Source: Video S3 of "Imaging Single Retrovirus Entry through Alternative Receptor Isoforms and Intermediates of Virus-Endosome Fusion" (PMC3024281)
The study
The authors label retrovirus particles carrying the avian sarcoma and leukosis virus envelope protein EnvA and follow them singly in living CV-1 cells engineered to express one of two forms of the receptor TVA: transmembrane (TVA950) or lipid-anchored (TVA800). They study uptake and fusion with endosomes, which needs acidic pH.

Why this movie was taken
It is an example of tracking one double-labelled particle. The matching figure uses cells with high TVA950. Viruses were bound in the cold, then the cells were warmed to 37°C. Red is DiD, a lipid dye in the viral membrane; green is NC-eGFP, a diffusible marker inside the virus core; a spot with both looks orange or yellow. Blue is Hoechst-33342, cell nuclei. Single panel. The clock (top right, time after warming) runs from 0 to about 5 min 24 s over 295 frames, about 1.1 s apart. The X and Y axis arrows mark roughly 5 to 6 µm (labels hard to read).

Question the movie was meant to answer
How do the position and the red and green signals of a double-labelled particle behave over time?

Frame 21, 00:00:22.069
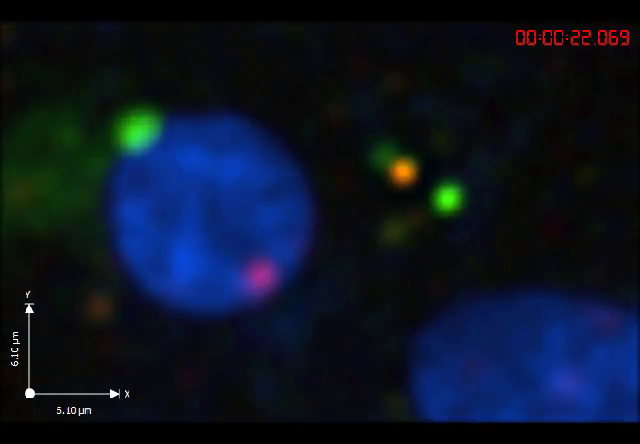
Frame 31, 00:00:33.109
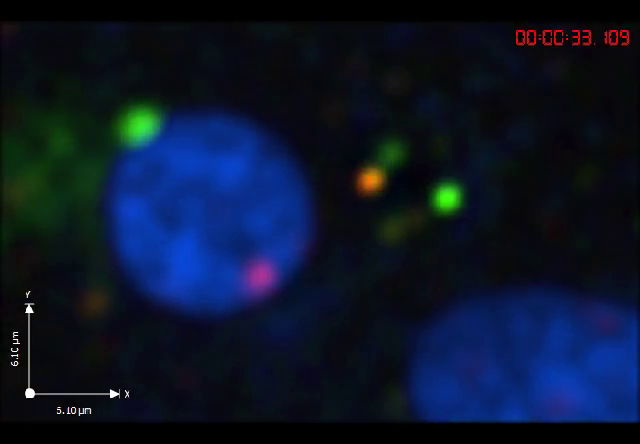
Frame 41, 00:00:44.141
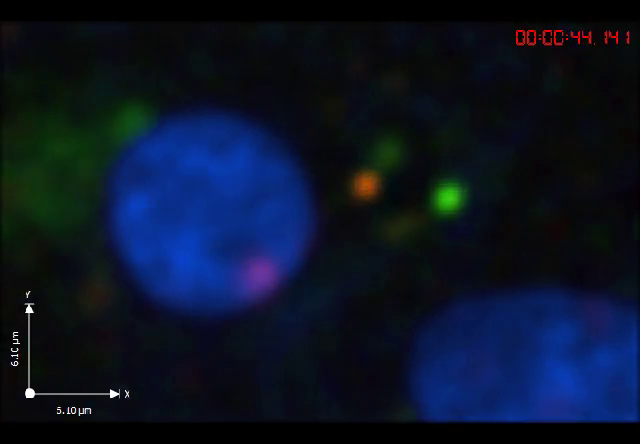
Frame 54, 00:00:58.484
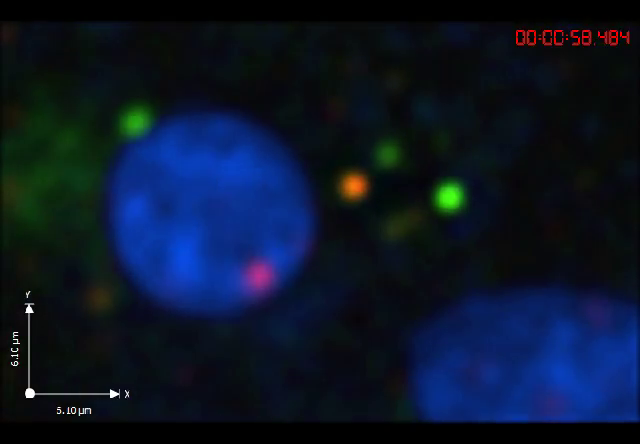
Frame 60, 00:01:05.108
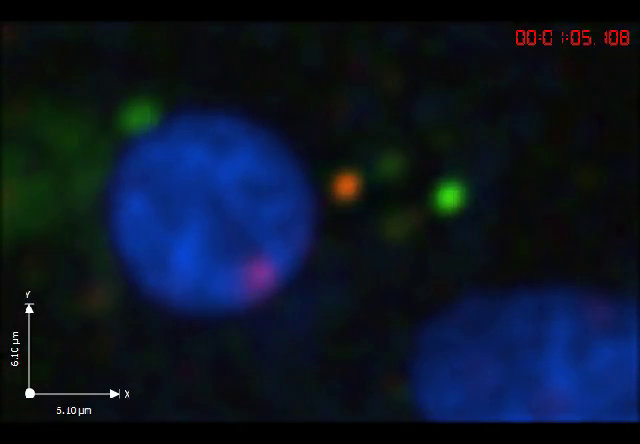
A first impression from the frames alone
Early dip and partial recovery of NC-eGFP might be acidification followed by pore-driven re-neutralisation, before the main loss. NC-eGFP weakens relative to DiD between about 33 and 42 s, partly recovers by 57 s, then holds for about half a minute before the main fall. My earlier notes used the recovery to argue against a pore. An alternative is that the virus interior acidifies and dims eGFP, then a tiny pore to neutral cytosol restores pH and brightness without letting protein out, and later enlarges or lets mature marker escape. That would put first pore opening tens of seconds before content loss. The sequence is inferred; a small vertical move of the particle remains a simple alternative.

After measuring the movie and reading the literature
Green dip and recovery largely follows microscope focus
One virus particle's green signal dips and partly recovers before it is lost, but all six other spots measured dim and brighten at the same moments, so a focus wobble probably explains most of the recovery, while a smaller early loss of green stays unexplained.

The deciding tests, a z-stack, a fusion inhibitor and a pH-insensitive core marker, do not exist for this movie, and the evidence is one particle. The proposal is that the virus interior acidified, dimming eGFP, and that a tiny pore to neutral cytosol restored brightness before protein escaped.

What is seen: green over DiD falls from 0.52 to 0.41 by 37-42 s, bottoms at 0.31 at 43.5-47 s, returns to 0.42 at 55-58.5 s, dips twice more, and is nearly gone by 100 s.

The rebound is the core of the proposal, and it is shared. In the same windows 8 of 8 traces from 6 other spots, of both colours, fall and return by more than 10% (visible). In 2 of 2 other two-coloured spots green falls more than red, so the ratio does not cancel the effect. Shared flicker is strong here (median r 0.62) but not in S1 or S2 (0.12, 0.02). The paper describes early focal drift and autofocus, and blames drift for an eGFP bump in Fig S3.

How much this explains is less certain. Using the other spots' green/red slopes, three of four estimates leave no significant unexplained rebound; the fourth leaves 0.31 log units (0.07 to 0.53). The particle barely responded to the field dip at 8-13 s, lagged its neighbours at 50-53 s, and control ratios correlate weakly with its ratio. I infer focus or height as main cause at 0.78. Re-neutralisation is not demonstrated: the ratio after the notch merely equals that before it.

Separate is the earlier step: green to 0.74 with DiD at 1.01, while 7 of 8 other traces do not fall; one moving green spot does, to 0.80. It coincides with a fast run. Height change with offset colour planes, mild acid quenching or a small pore all remain untested.

The source shows this particle only as stills and a track (Fig 4A). It plots stepwise release in 800H and 950L cells (Fig 7) and lipid mixing about a minute before content loss (Fig 8). The nearest paper, PMC3739801, tested acidification and pore-driven re-neutralisation with paired markers; content loss usually coincides with it, one particle being late.

Verdict: the dip is real in the pixels; the rebound is probably a focus artefact; the pH-then-pore sequence is unsupported (0.05), and the idea is already in print.

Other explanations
1. Acidification then pore-driven re-neutralisation (the proposal). For: permeant acid quenches eGFP in these virions to about 30-40%; the one slope estimate leaving unexplained rebound keeps it possible. Against: 8 of 8 other traces share the event; the particle's own DiD dips 25%; in-focus ratio does not rise above the 37-42 s level; impermeant acid did not acidify the interior, with or without sTVA, though the authors say prolonged activation or a target membrane might. Untested: inhibitor, pH-insensitive marker. 0.05.
2. For the early step: small or transient pore with partial release. For: green 0.74 with DiD 1.01, no return to the starting level. Against: one particle, moving 5-9 px per frame during the fall, height unknown. 0.25.
3. For the step: height change with red and green focal planes offset. For: coincides with the run; heights differ between spots (8-13 s); another moving green spot also falls to 0.80. Against: 7 of 8 other traces do not fall, and control slopes would predict some red loss. 0.45.
4. For the step: mild acid quenching without re-neutralisation. Untested. 0.15.
5. Overlap with a dim green spot (visible near frames 25-29): ratio was already 0.55-0.66 before close approach; minor.
6. Bleaching: green neighbour does not decline overall; rejected.

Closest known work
Nearest: PMC3739801 (opened). Same group, ASLV-A envelope, core pH sensor YFP-Vpr with pH-resistant iCherry: interior acidifies, then re-neutralises through the pore, usually together with content loss; one particle lost content late, attributed to slow pore dilation; pores can close for 10-20 s. Same mechanism as proposed, tested with the right markers. Differs: HIV-1 cores, NH4Cl-synchronised.
PMC3349758 (opened passages): reversible GFP quenching by intraviral acid, partial content loss, partial GFP recovery on core release in TVA950 cells.
PMC4065388 (opened passages): two-step content release read as transient pore closure; a signal drop attributed to leaving the focal plane.
PMC3024281 (source, opened): Figs 7, 8, S3.
PMC3295812 (abstract only): influenza interior usually acidifies before the pore.
Left as new: nothing established; at most one possible stepwise release in a high-TVA950 cell.

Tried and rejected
Joint Gaussian fits: red clipping destabilised red amplitude and green width hit its bound; used only for distance to, and flux of, the dim green spot. Predicting green from the particle's own fitted slope is circular; replaced by slopes from two other spots with block bootstrap. Spot width is fixed by the aperture and nuclear sharpness gave NaN correlations, so neither reports focus. Diffuse left area too affected by background. Frame repeats: none found, smallest frame difference 2.0. First S2 measurement ran out of memory; rerun on part of the movie.

